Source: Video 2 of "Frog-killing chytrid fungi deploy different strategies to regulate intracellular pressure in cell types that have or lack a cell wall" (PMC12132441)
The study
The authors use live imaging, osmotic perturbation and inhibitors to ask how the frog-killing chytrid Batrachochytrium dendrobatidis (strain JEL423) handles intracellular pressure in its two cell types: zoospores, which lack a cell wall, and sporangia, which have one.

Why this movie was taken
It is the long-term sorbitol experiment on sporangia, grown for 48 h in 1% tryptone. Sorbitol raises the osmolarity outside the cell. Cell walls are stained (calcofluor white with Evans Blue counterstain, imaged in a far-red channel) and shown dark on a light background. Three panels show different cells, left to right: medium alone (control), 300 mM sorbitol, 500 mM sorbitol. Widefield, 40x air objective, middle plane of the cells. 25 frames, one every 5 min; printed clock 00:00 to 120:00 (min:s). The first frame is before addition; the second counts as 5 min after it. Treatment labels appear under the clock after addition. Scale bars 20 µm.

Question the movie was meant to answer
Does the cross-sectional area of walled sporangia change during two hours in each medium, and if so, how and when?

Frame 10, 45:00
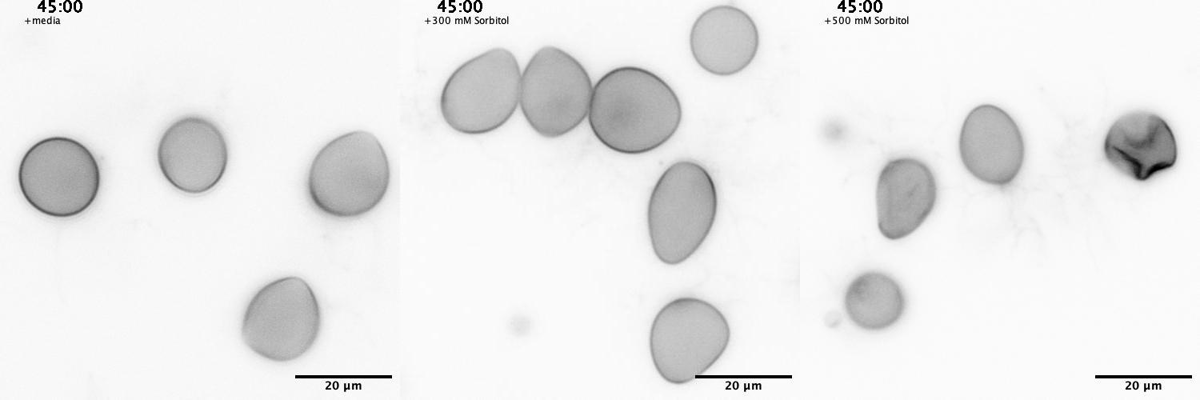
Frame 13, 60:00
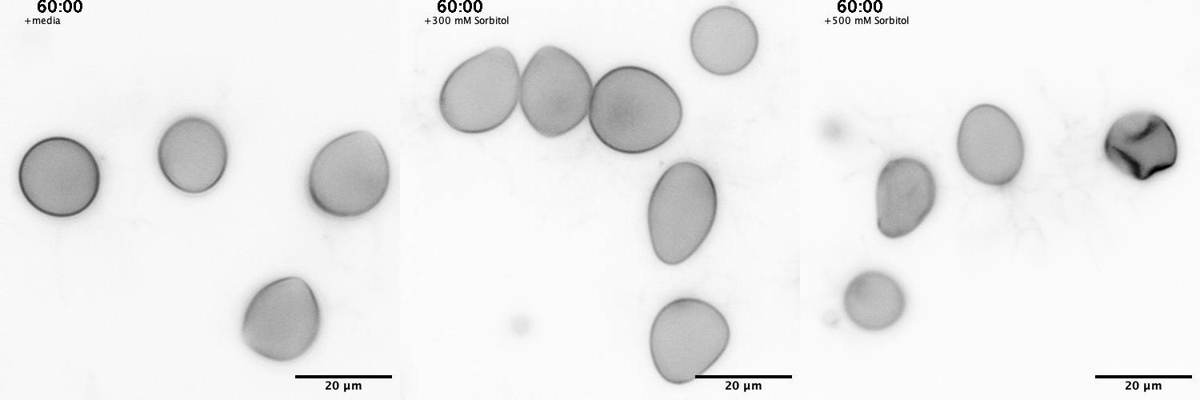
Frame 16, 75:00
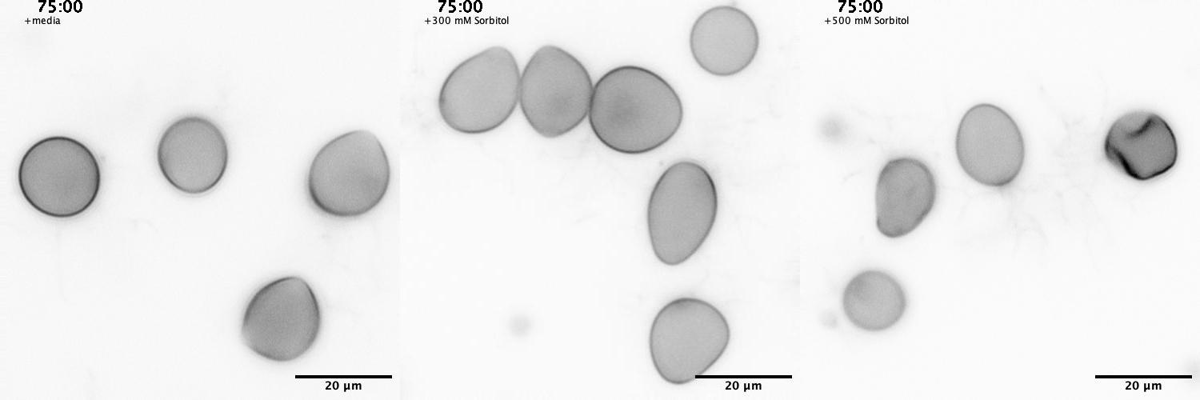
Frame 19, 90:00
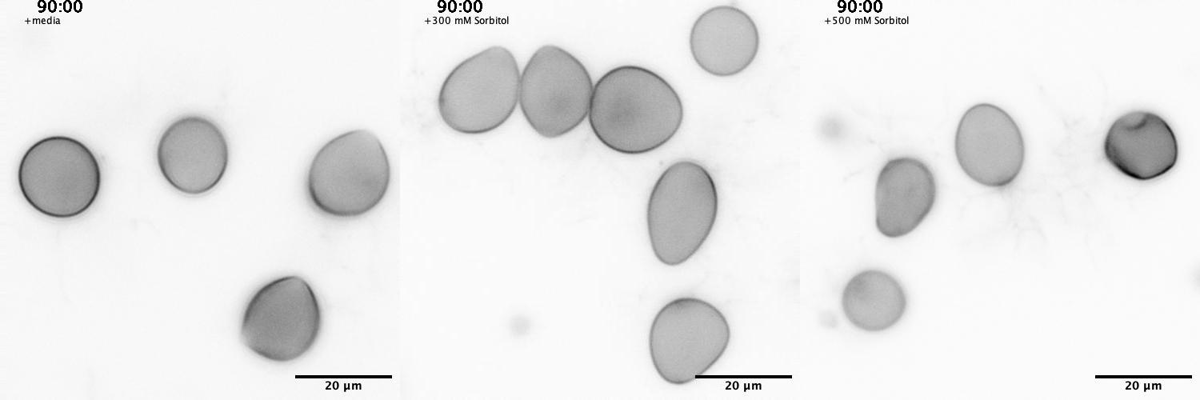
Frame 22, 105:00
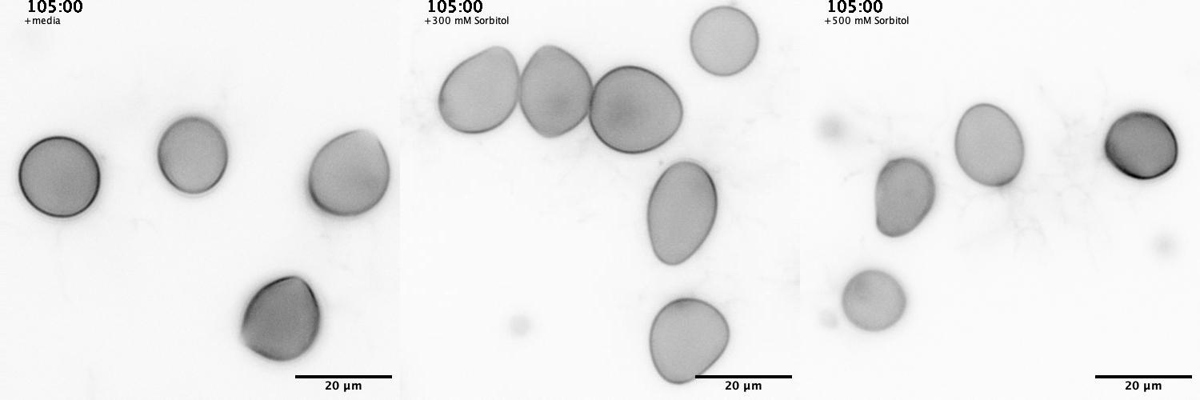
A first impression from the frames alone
One control sporangium develops pale, pointed wall corners while the rest of its wall darkens strongly. Frames: the left corner is blunt and stained at first. By about frames 9-11 it is sharper and its tip paler, before most of the darkening (clear from about frame 14). By frame 25 the wall and face are far darker than at the start, but the left corner stays pale and the upper tip is lighter than its flanks. Knowledge: Bd sporangia form discharge papillae with locally different wall before zoospore release. Inference: local wall thinning or softening may come first, with pressure pushing the weak spot outward, while the rest of the wall is reinforced or becomes more open to dye. That order would link turgor to building the exit site, which the experiment was not designed to look at.

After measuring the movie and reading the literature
Weakly stained, slightly sharpening wall poles on sporangium
In one of four untreated chytrid cells the wall stain nearly tripled over two hours while two small patches lagged behind and became slightly more pointed, which may be spore exits forming but may also be cell geometry or focus.

The tests that would settle this finding cannot be run: there is no z-stack, no membrane or nuclear dye, and no filming through to spore release. What follows is one cell out of four controls.

That cell does behave differently. Over two hours its stain rose 2.8-fold, against about 1.55-fold in its three siblings. From frames 11-13 to the end its face rose 1.73-fold; no other of the 14 cells measured exceeded 1.19. Two places on its outline, the left corner and upper tip, lag.

The first reader's wording needs correcting. The corner gains 2.7-fold while the flanks gain 3.2-3.6-fold; it is pale only by comparison, mildly so from frame 1 (0.85 of its neighbours, 0.66-0.68 from frame 12). The tip was pale from the start (0.74). The order holds in this cell: corner contrast was almost complete before the surge. But the early change is mainly a blurring that peaks near frame 19 and partly reverses. Sharpening by frames 9-11 is seen only in unreliable contours. A simulation that dims the early image without moving the wall leaves a small real pointing later: tip curvature up about a quarter, outward shifts of about 0.4 and 0.2 um, part of it growth.

The leading biological reading, at about 40%, is a sporangium preparing exits. The poles are discrete and away from the visible rhizoid, and the cell barely enlarged until frame 18. Chytrid zoospores leave by papillae or plugged pores.

Several measurements cut against it. The second control cell with a pale pole hardly changes. An elongated sorbitol-treated cell has a pole almost as pale, 0.65 against 0.60, so shape alone may pale an end. A corner bending out of the single widefield plane would blur and pale; steady flanks exclude only tilt of the whole cell. Injury could explain the surge: the ring/face ratio dipped from 1.40 to 1.19 before returning to 1.32, although the wall ring itself brightened 3.2-fold. Thinning, softening and turgor are wholly untested.

The paper plots area only. Fig. S1B shows this very cell, dark and pointed at 120 minutes, without comment; Fig. S1A's controls show no such cell at print resolution. Video 1 is too short to test it. The nearest known result is the plugged discharge pore of Rhizoclosmatium; only the live order of events would be new.

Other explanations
1. Optical: the corner bends out of the focal plane, so it blurs and looks pale (about 30%). FOR: blur 4.4 to 8.5 px with partial recovery; 0.60-NA widefield, one plane. AGAINST: whole-cell tilt or focus drift should change the flanks, which stay steady, and the tip moves outward. A local out-of-plane bulge is not excluded and could itself be a papilla.
2. Geometry or a fixed less stainable pole, with no development (about 22%). FOR: both places were already paler in frame 1 (0.85, 0.74); the right-hand cell's pole hardly changes; an elongated sorbitol cell shows pole contrast 0.65. AGAINST: relative stain itself falls in the lowest cell and curvature exceeds the dimming simulation.
3. Injured or dying cell admitting Evans Blue (about 8% for the corners; more plausible for the surge). FOR: the related dye trypan blue enters dead yeast; only this cell of 14 surges; its growth stalled; its ring/face ratio dipped from 1.40 to 1.19 in mid-movie and the face flattened (r28-33/core 1.08 to 0.98), though a non-surging sibling flattened too, 1.14 to 1.01. AGAINST: the ring/face ratio returned to 1.32 and the wall ring itself rose 3.2x. No viability dye was used here.
4. Display scaling, bleaching or repeated frames: rejected (siblings rise far less, stain rises, no two consecutive frames are identical).

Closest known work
Nearest opened: PMC8887899. In the chytrid Rhizoclosmatium globosum zoospores leave by a discharge pore, an aperture in the wall obstructed during development by a fibrillar plug. Same: localized wall discontinuity on a sporangium. Differs: other species, electron-microscope reconstruction, no live order. Left as new: only the order of relative paling before a stain surge in one live Bd cell, with exit identity unproven.
PMC3401113 (opened): Bd zoospores leave through discharge papillae; no live wall staining of their formation in passages read.
PMC7213984 (opened): Spizellomyces sporangia develop discharge papillae while nuclei cellularize; other species.
PMC7575076 (opened): zoospores exit via discharge papillae; no wall data.
PMC9849195 (opened; abstract): empty chytrid sporangia stain most effectively; snapshots.
PMC4324143 (opened): trypan blue, a related dye, marks living yeast walls and enters dead cells; basis for rival 3.
PMC12595416 (opened): Bd chitin synthase and release timing; no papillae in passages read.
Classic Bd ultrastructure papers were not found in this collection, so absence in print is weak evidence.

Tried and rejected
Whole-field focus drift or display scaling (siblings steady). Rhizoid attachment as the pale spot (the visible thread is elsewhere). 'The corner loses stain': rejected, it rises 2.7x. 'Sharpening is only dimming': simulated twice; a check showed high-level contours are unreliable, a check left a small real change at the half level. Pole count over 14 cells: detects the two visible pale poles, but also returns 0.73 for a round control with a broad asymmetry and 0.65 for an elongated sorbitol cell, so it does not separate papillae from shape. Discarded there: 300 mM lowest cell (scale bar), touching cells, sorbitol early-to-late comparison (early frame precedes shrinkage and staining jump), one Video 1 cell (implausible 0.3, probably clock text or centring). My earlier visual reading that no sorbitol cell had a pale pole is withdrawn. Bottom-arc measurements and fixed-threshold areas discarded (scale bar; rising stain). Right-hand cell's tip is too noisy for curvature.

